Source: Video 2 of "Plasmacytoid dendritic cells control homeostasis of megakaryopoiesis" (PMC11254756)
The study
Platelets are made in bone marrow by large cells called megakaryocytes (MKs), which arise from smaller progenitors (MKPs). The authors use two-photon microscopy in living, anaesthetised mice to follow these cells over hours to days, and study what controls their numbers.

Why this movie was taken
It is part of the basic description of the lineage in Vwf-eGFP reporter mice, with no platelet-depleting treatment mentioned. The same skull (calvaria) marrow field was revisited through an implanted window. Top panel: fluorescence, with MKs and MKPs green (VWF-eGFP), blood vessels magenta (injected TRITC-dextran) and bone blue (second harmonic signal). Bottom panel: 3D rendering of the same field, where cyan marks cells the authors class as mature MKs and yellow marks cells they class as starting out as MKPs; the grey surface is not explained. There are four time points, each a 3D stack; the printed clock runs from 0 h to 32.5 h. Scale bar 50 µm.

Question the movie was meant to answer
What happens to individual MKs and MKPs over this period, in number, size and position relative to the vessels?

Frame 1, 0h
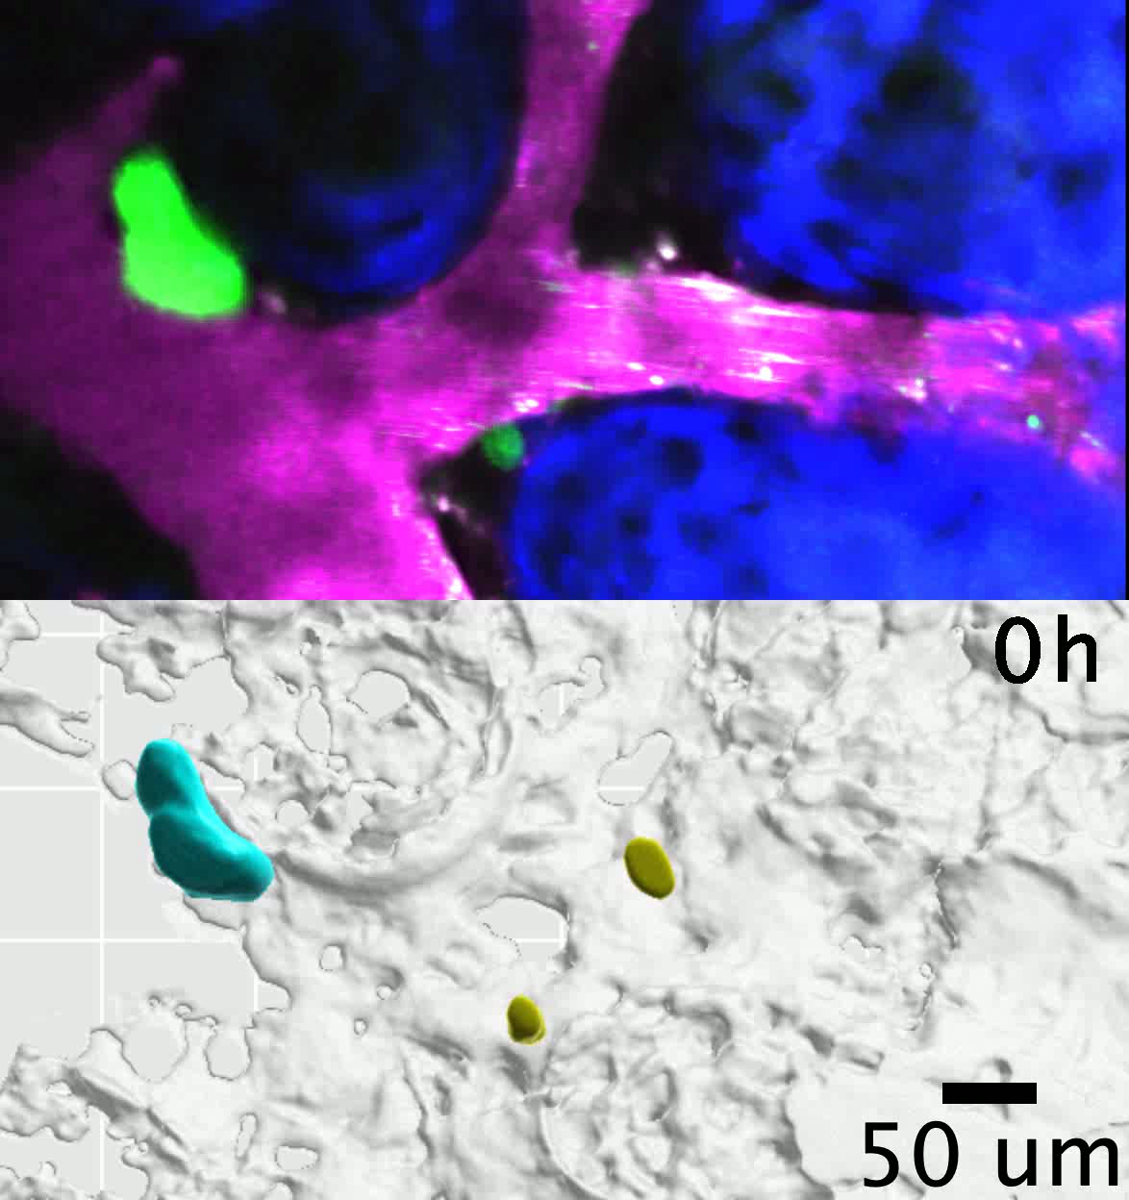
Megakaryocytes in skull marrow sit against sinusoids, the wide, thin-walled vessels into which they shed platelets. From other work, their progenitors enlarge by endomitosis, copying DNA without dividing, and build up the granules and membrane needed for platelets; an MK is eventually used up, so progenitors must replace it. The Vwf-eGFP reporter marks both stages, so size helps to separate them. Revisiting one field over 32.5 h tests whether individual progenitors grow, divide, move or stay put, and whether mature cells persist.

At the start, a large, bright mature MK body lies along the broad sinusoid where it curves around bone. It is roughly 100 µm long with a waist, so it could be one elongated cell or two touching MKs. One small, round, dimmer MKP, about 20 µm across, occupies the narrow space between vessel and bone, already next to the vessel. The rendering includes a second MKP near the vessel branch point that has no clear counterpart in the fluorescence view, probably because it lies at another depth. Dextran fills the branching vessels, and the streaks inside them probably come from moving blood cells, suggesting that the sinusoids are perfused. One frame cannot show growth or migration.

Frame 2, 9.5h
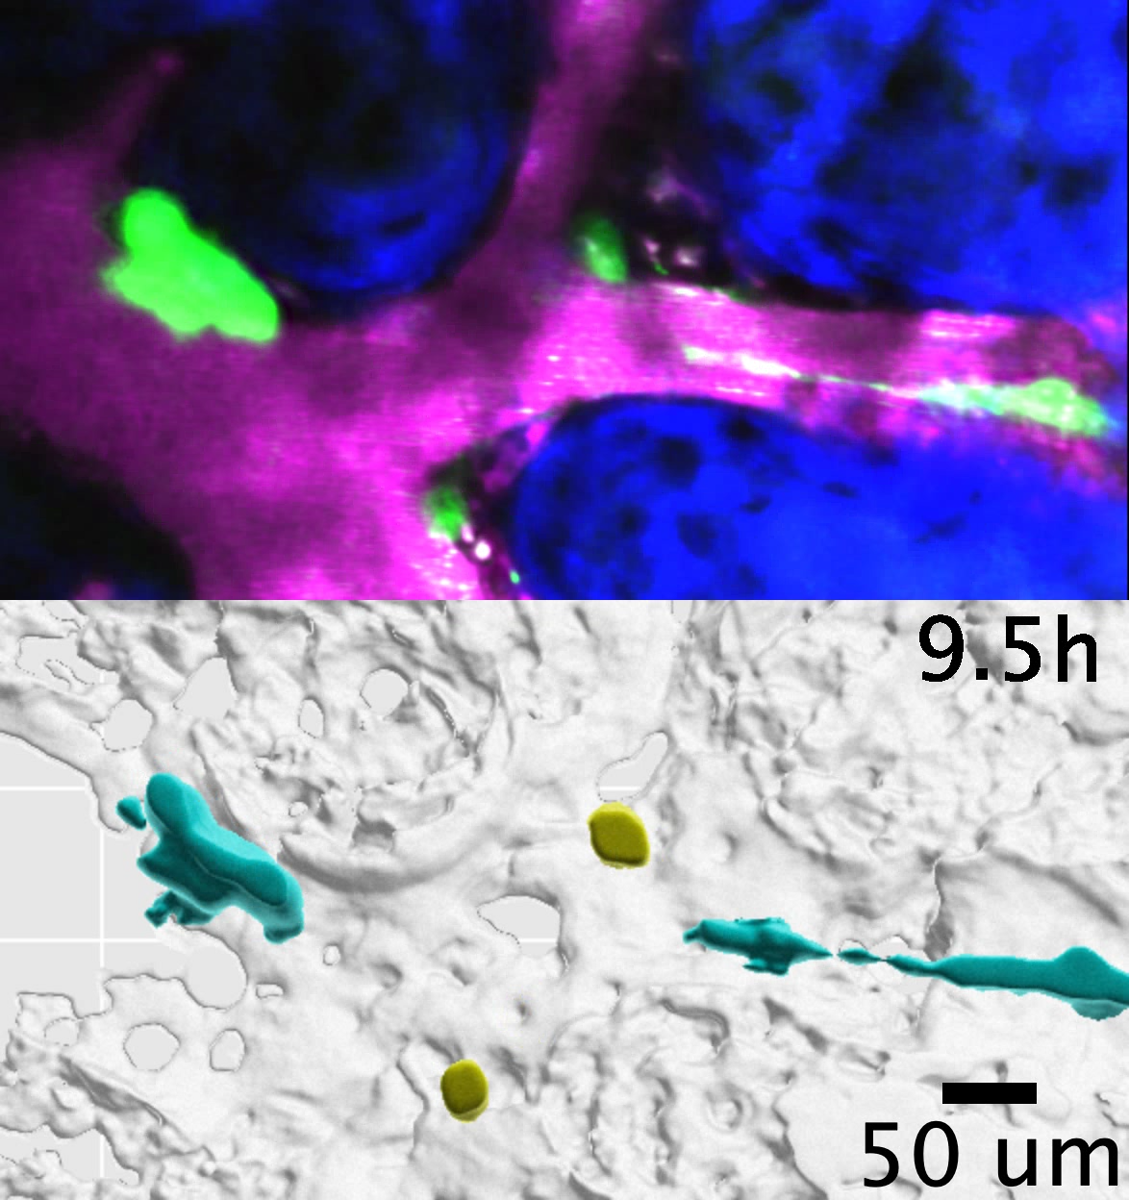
An MK has entered the bloodstream, or sent a large part of itself there. A GFP-bright, mature MK-class body appears within the right-hand vessel, joined by a very thin bridge to a second segment, about 230 µm in all and parallel to the vessel. A proplatelet drawn out by flow would look like this; so would a large protrusion, which in non-thrombocytopenic mice was the commoner way for MK cytoplasm to enter sinusoids (PMC6211653). The cell was not evident here at 0 h, so it may have extended in from another depth or beyond the field, or drifted in and lodged. Platelet release itself is not seen.

The original MK persists by the bone but is no longer smooth: its lumen side is lobed and ragged, and its body sits about 15 µm further along the bone edge. A small detached piece lies off its upper end, where dim GFP has appeared that was absent at 0 h. This could be shed MK material or part of another cell.

Both MKPs remain single. They are about a fifth wider in the rendering, but the lower one is unchanged, about 19 µm, in fluorescence, so growth is modest at most. If identities hold, the lower one moved 45-50 µm along the vessel edge, and the other about 20 µm. No GFP cell remains at the lower one's old site. The second MKP is now visible in fluorescence at the branch corner, supporting the earlier depth explanation.

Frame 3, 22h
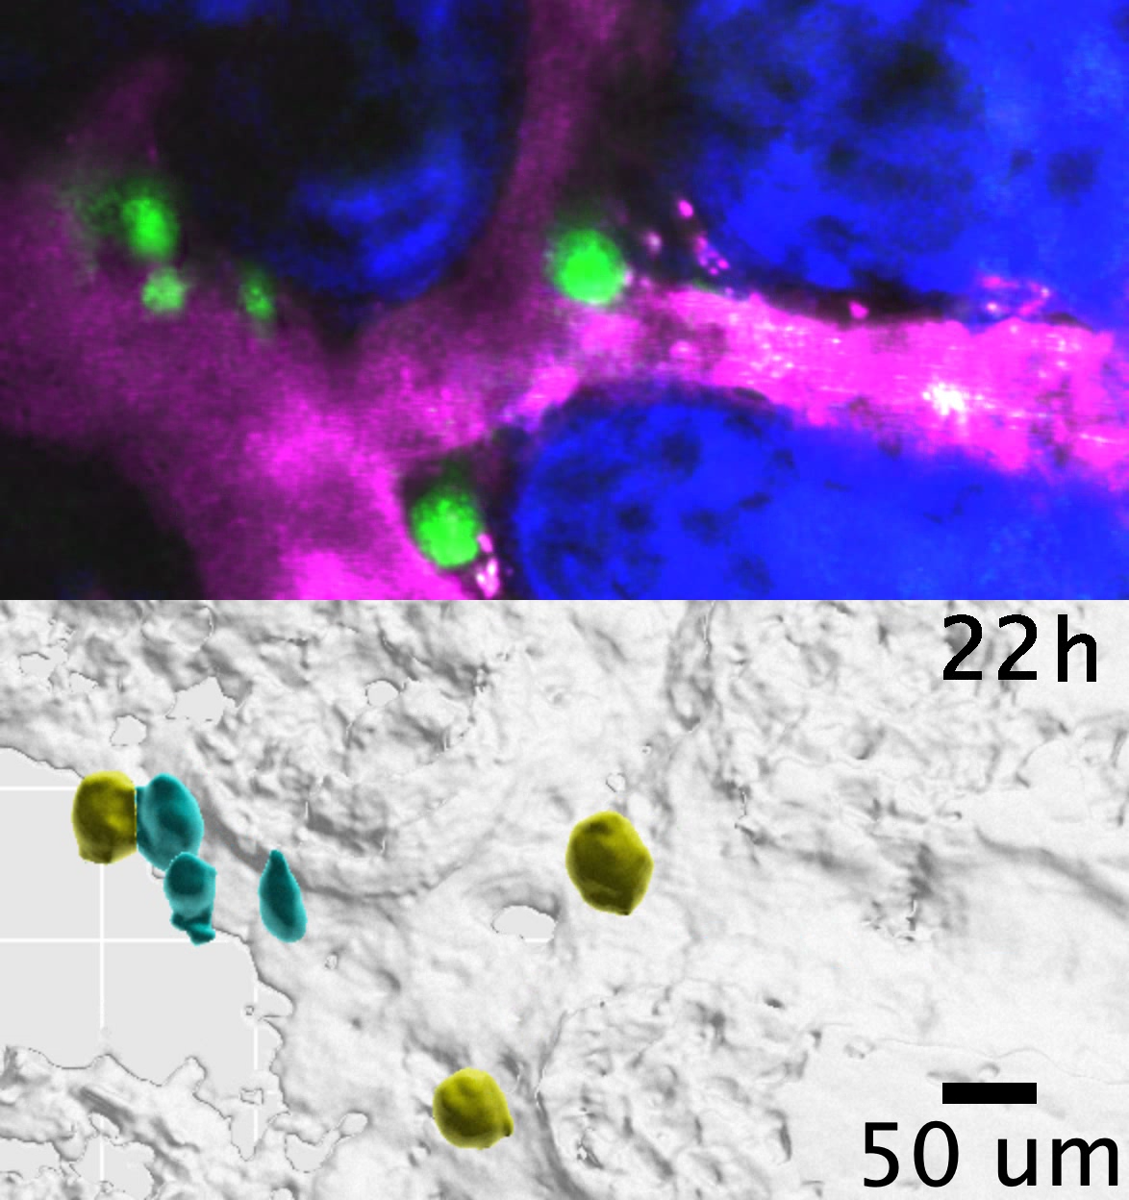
The mature MKs are being lost while MKPs enlarge in place. The long MK by the bone is reduced to three separate, dimmer remnants along the same sinusoid edge, each about 20-50 µm long, and roughly three quarters of its GFP-positive area in the fluorescence view is gone. Two of the remnants are compact and rounded rather than thin or beaded. That shape fits a dying cell breaking into bodies as well as it fits an MK that has shed its cytoplasm; no death or platelet marker decides. The MK stretched inside the right-hand vessel is gone and dextran fills its place, so it probably fragmented into the flow or was swept downstream.

Both tracked MKPs have grown to about 35-50 µm across, roughly 1.4-1.5 times wider in the rendering and so around threefold in volume. Each is still single and brighter, which fits endomitosis with cytoplasmic expansion, though DNA content is not shown. They shifted only 10-15 µm, which weakens the earlier suggestion of sustained motility; in other work MKs were largely sessile (PMC5527048).

A third MKP-class cell is now rendered against the uppermost remnant. In fluorescence it is only a dim, grainy patch touching that remnant, at the site where dim GFP first showed at 9.5 h. It may therefore have been there already, beside or below the bright MK; at this time point a piece of the MK is not excluded.

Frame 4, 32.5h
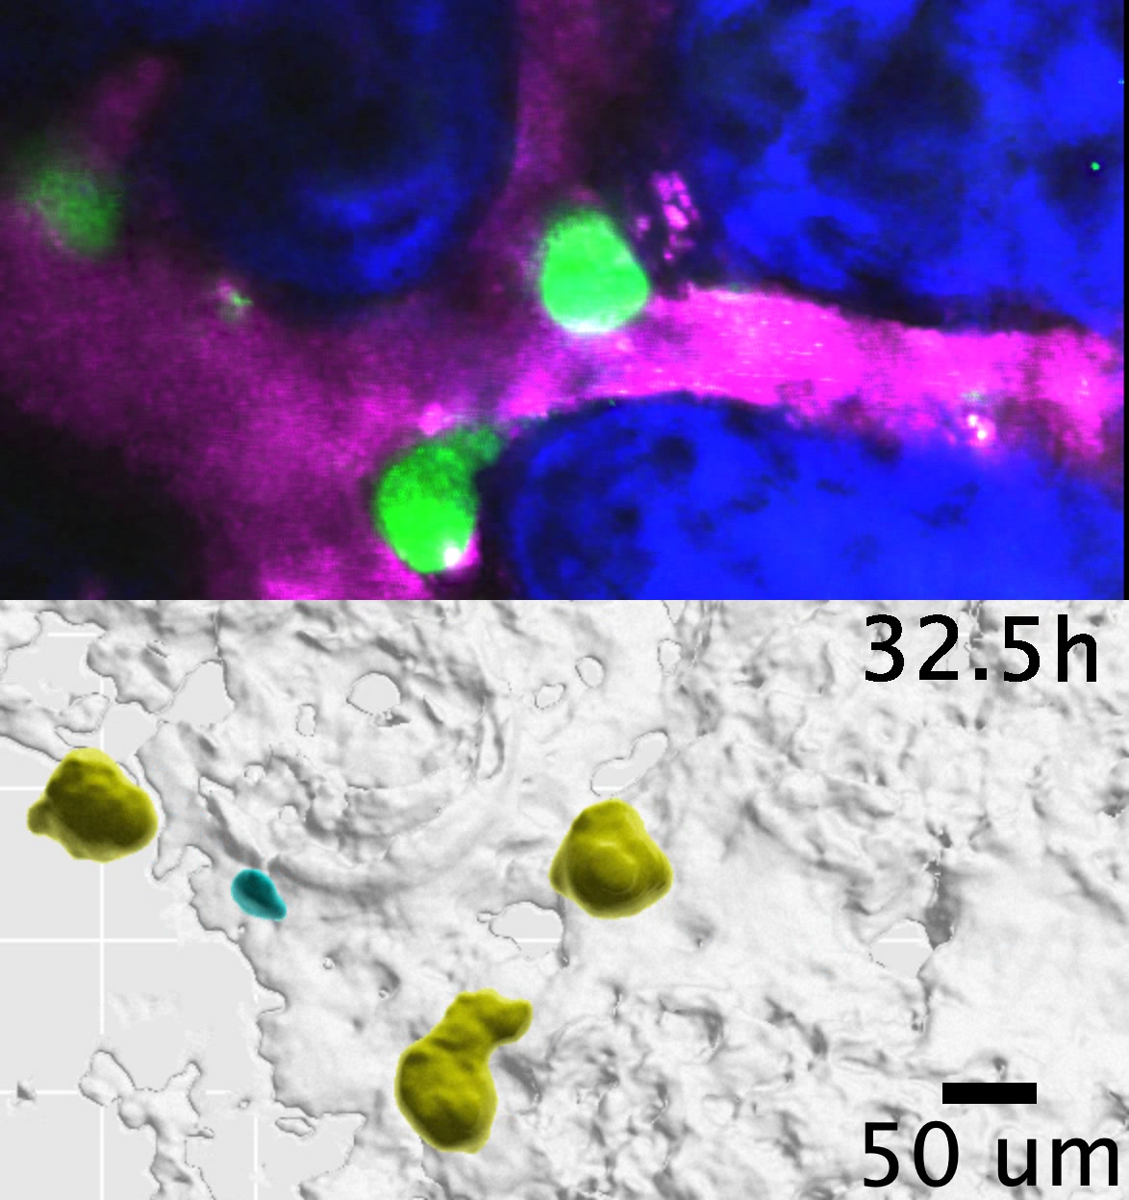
New large cells now dominate the field: the old MK by the bone is almost gone, while all three MKP-class cells have reached about 60 µm in the rendering, close to mature MK size. Whether they can yet make platelets is not shown. Of the three remnants, only one is left on the sinusoid edge, rendered about 25-35 µm long but only a dim speck in fluorescence. It overlaps a spot of dextran brighter than the nearby lumen, so a phagocyte may be clearing it. The others may have broken up into the flow or been engulfed; their loss fell between time points.

The MKP at the branch corner is about 60 µm across, roughly twice its 22 h volume, and has hardly moved. It presses broadly against the vessel. The third MKP has also enlarged to about 60 µm and become rounder in fluorescence, though still dimmer than the others, so it is unlikely to be an MK fragment. None visibly divided, which again fits endomitotic growth.

The lower MKP has widened and sent a blunt arm, about 30-40 µm long, along the vessel-bone edge. This may be an early protrusion toward platelet release, but shape change in a confined space or a touching neighbour is also possible.

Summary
In this marrow field mature MKs are lost over 32.5 h while MKP-class cells enlarge beside the same vessels, as expected if progenitors replace spent MKs. At 0 h one mature MK, possibly two touching cells, lay along the broad sinusoid, with two small MKPs by the vessels further along. By 9.5 h the MK had become lobed, with a small detached piece, and another MK-class cell lay stretched about 230 µm inside the right-hand vessel, resembling a proplatelet or large protrusion. By 22 h the stretched cell was gone and the bone-side MK was reduced to three pieces, two of them rounded. Only one small piece remained at 32.5 h.

Meanwhile the MKPs grew modestly at most until 9.5 h, then to about 35-50 µm by 22 h. A third MKP-class cell was first rendered at 22 h, though dim GFP marked its site at 9.5 h. By 32.5 h all three were near mature size, and one had sent out a blunt arm. None visibly divided, which fits endomitosis, known from other work. Neither platelet release nor cell death was captured, so how the MKs were lost is open.

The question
The movie answers this partly. MKP-class cells went from two (0 and 9.5 h) to three (22 and 32.5 h), with no visible division. The branch-corner cell roughly doubled in width in the rendering, from about 30 to 60 µm. It stayed beside the vessel throughout, moving about 20 µm before 9.5 h and little afterward. The lower cell shifted 45-50 µm along the vessel by 9.5 h, if it is the same cell, then its body stayed nearly in place. The bone-side MK shrank and fragmented: compare 9.5, 22 and 32.5 h. Gaps of about 10 h leave identities, brief divisions, the third cell's origin and the fate of lost MKs unresolved. One field cannot establish typical rates.

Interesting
1. The third MKP-class cell enlarged next to the dying or shedding MK. Loss of an MK might free space or growth signals for a neighbour. Confidence is low, because the other two MKPs enlarged well over 100 µm away, and the third cell's site already held dim GFP before the collapse. Laser-ablating single MKs and measuring MKP growth against distance would test this.

2. The lower cell's arm at 32.5 h reaches back to about where the MKP sat at 0 h. It could be an early protrusion toward platelet release or a probing one. A second cell left behind at that site is less likely, because none is seen there at 9.5 or 22 h in either view; a true shift of 45-50 µm remains the simpler reading. Multicolour or photoconvertible labelling, with hourly imaging, would decide.

3. Bright puncta lie outside the vessels, close to both growing MKPs. At 0 and 9.5 h they are also strong in the GFP channel, so autofluorescence may contribute. By 22 and 32.5 h, near the branch-corner MKP, they are more numerous and dextran dominates, which fits phagocytes taking up dextran, perhaps macrophages. The last MK remnant also overlaps a dextran-bright spot, so such cells might clear MK remains. Confidence is moderate for uptake and low for function; leakage is possible. A macrophage reporter and macrophage depletion would test it.

